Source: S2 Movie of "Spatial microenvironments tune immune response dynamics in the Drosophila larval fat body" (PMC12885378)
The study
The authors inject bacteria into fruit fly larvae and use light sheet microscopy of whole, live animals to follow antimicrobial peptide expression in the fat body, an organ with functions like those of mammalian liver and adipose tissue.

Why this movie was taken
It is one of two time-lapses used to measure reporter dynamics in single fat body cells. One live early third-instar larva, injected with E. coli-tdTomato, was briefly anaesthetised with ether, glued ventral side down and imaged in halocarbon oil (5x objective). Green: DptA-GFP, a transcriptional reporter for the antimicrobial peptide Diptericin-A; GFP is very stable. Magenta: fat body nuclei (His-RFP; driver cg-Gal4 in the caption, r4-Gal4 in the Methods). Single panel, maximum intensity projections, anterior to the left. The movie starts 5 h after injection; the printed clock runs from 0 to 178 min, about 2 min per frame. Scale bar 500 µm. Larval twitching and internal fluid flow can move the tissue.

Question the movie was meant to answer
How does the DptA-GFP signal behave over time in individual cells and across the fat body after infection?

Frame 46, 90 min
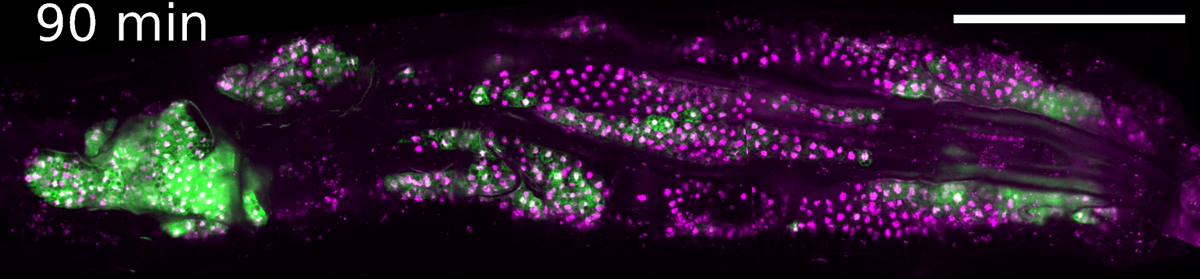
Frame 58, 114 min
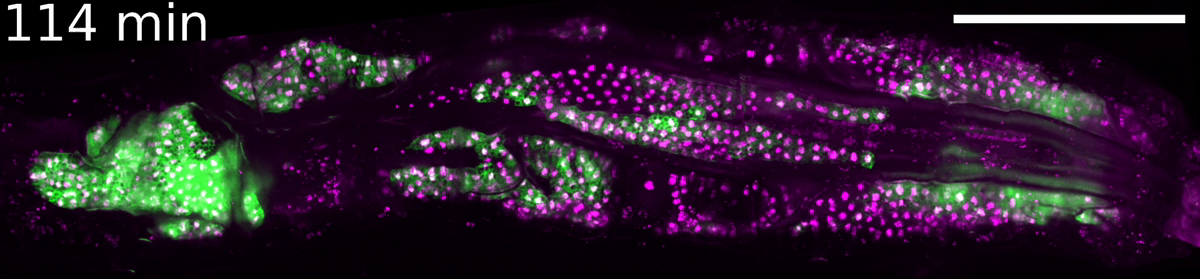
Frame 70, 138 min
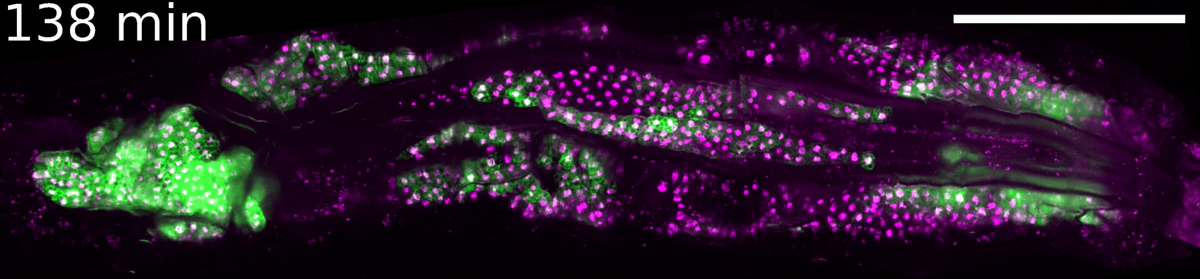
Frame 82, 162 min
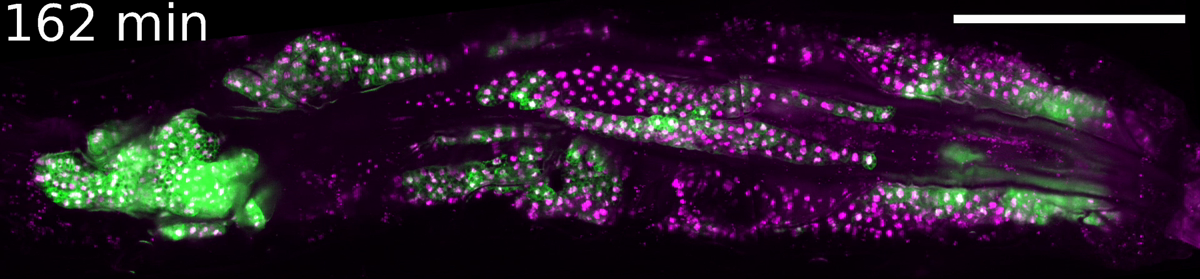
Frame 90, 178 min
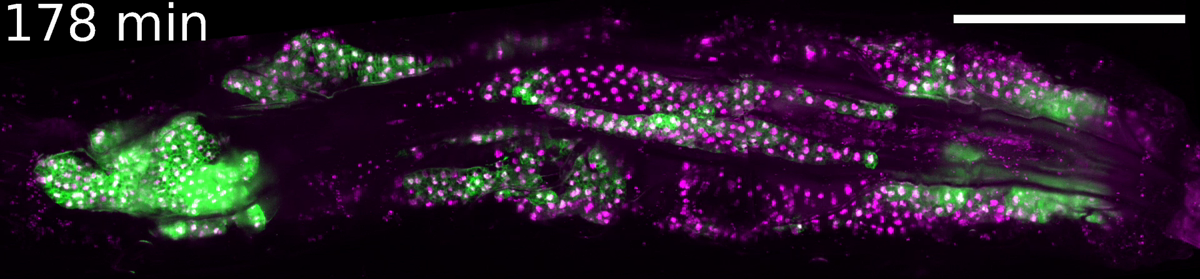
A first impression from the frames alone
Regions that started at different times level off at about the same time. Frames and notes: the anterior cluster, flanks and midbody reach half-signal at clearly different times (about 34, 55-60 and 75 min), yet total DptA-GFP is nearly flat from about 114 min, apart from slow gains in some midbody cells and a midline patch. Late starters therefore do not appear to run a delayed copy of the early cells' rise; they stop gaining at a lower level. Inference: an organ-wide event may end net accumulation, such as falling peptidoglycan as bacteria are cleared, systemic negative feedback (amidase PGRPs, Pirk), or declining health of the animal. A technical version is serious: GFP maturation needs oxygen, and a larva under oil after ether could become hypoxic; bleaching could also balance synthesis. If a shared shut-off is real, a cell's final level would depend on how early it started, giving a simple source for the mosaic.

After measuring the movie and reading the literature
Immune-reporter plateau is real, but not synchronous
In one infected fly larva, two thirds of the fat body cells measured (118 of 179) had largely stopped gaining immune-reporter glow after two hours of filming, but they stopped at different times, and most cells measured in a second larva (80 of 104) were still gaining, so a single organ-wide off-switch is not shown and the cause stays untested.

What cannot be tested comes first. These movies hold no bleaching control, no constitutive or freshly induced GFP and no measure of oxygen or heartbeat, and only two larvae were filmed. The cause of any plateau is therefore open.

After bacteria enter a larva, fat body cells switch on antimicrobial peptide genes. The first reader saw regions of one larva start to glow at different times yet level off together, and proposed an organ-wide event that ends accumulation.

The levelling is real in S2. Total signal reaches 96% of its final value in the 100-120 min window and stays flat. Among 179 tracked unsaturated cells, 118 slow to under a quarter of their peak rate after two hours, as do 68 of the 92 with steady nuclear signal, so clipping and focus are not the whole story. Still, 75 of the 179 gain more than a tenth of their final level between about 120 and 170 min. The staggered rise is also seen: half-rise at 48 min in front, 60-62 in the tail, 74 in the midbody. Clipped black level could account for roughly 8-12 of those 26 minutes.

The synchrony is only partial. Half of the cells (88 of 179) stop within 15 min of 115 min, but 34 stop before 100 and 57 after 130, and the midbody and both tail flanks stop 20-25 min later than the front. One stop time for all cells is the worst of three simple models, and the test prefers it when it is simulated. The opposite idea, a fixed 90-min rise in each cell, beats a common stop in 113 of 179 cells but is no better than a common start with free stops; the upper tail starts with the front yet stops later. Differences in 90%-rise time are less certain, with intervals that include zero for two regions.

It does not repeat in S3. Its midbody cells were accelerating at 7 h after infection, when S2 levelled, and 80 of 104 tracked cells were still gaining in its last hour. That speaks against an off-switch at a set age of infection, though animals may differ. It also speaks against a technical limit set by time in oil alone, which I had favoured; I now give decline or low oxygen of the mounted larva about 35%, uneven cell-specific slowing 25%, bleaching 15% and organ-wide immune shut-off 10%. DptA mRNA stays high for days in stimulated adults, and the Methods note reduced oxygen.

The paper plots these traces in Fig 3B, including flattening cells and others still climbing at 8 h, but analyses only the initial rise. S5 Fig could not be opened. What remains is a caution: late levels in these two movies should not be read as immune shut-off.

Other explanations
1. Cell- or region-specific slowing with no single cause (different rates, local limits, normal approach to steady state): about 25%. For: 34 early and 57 late stops among 179; common start with free stop fits as well as any one-constraint model. Against: 88 of 179 cluster at 115±15.
2. Bleaching balancing synthesis: about 15%. For: S3 has 36 frames against 90 in S2, so less light, and it gains for longer; a plateau would also follow onset. Against: magenta steady (different dye and laser), and exposure per frame is only assumed equal. Not testable without a bleaching control.
3. Organ-wide immune shut-off (clearance, amidase PGRPs, Pirk): about 10%. For: half of S2 cells cluster; all midbody onset groups slow by 120 min. Against: common stop is the worst one-constraint model; S3 cells were accelerating at 7 h after infection (upper mid mean 28 at clock 60, 89 at 120) and 80 of 104 still gained at 8-9 h, although larvae may differ; adult DptA mRNA stays high.
4. Fixed ramp of about 90 min per cell: about 8%. For: beats common stop in 113 of 179. Against: beats common start with free stop in only 81 of 179; onset does not predict stop within any region (split-frame rho 0.27 overall); upper tail starts with the anterior yet stops 25 min later.
5. Saturation, tilt and focus as main cause: about 7%. Against: 68 of 92 steady-magenta unsaturated cells also slow.

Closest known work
Nearest: PMC12885378 (source, opened): same movies; flattening plotted in Fig 3B, not discussed. Left as new: only that stop times in S2 are not common to all cells and that S3 continues to gain. PMC11429692 (its preprint, opened by keyword): same. PMC8074482 (opened by keyword): adult bulk RNA-seq; DptA rises within hours and stays up for days; no live reporter or single cells. PMC3041801 (opened by keyword): amidase PGRP-SB1 induced by Imd, minor effect on Dpt at 6 h, PGRP-LB suggested as more efficient; feedback known, no single-cell timing. PMC5312090 (opened by keyword): oxygen affects GFP maturation in Drosophila, hence a second fluorophore as control. PMC2483946 (Rudra negative regulator of Imd; search opening only).

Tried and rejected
My first claim that S2 and S3 level at a similar time on the microscope: withdrawn after tracking S3 (80 of 104 still gaining). My argument that S3's sparser frames rule out bleaching: withdrawn for the same reason. A strict 90-min ramp: not better than common start with free stop. t50 against t90 (rho 0.70): mathematically coupled, not used. Lower front lobe fixed-box trace: magenta falls too. S3 total without saturated areas: broken by movement. Residual slopes of 10-30% after the stop did not rescue the common-stop model.

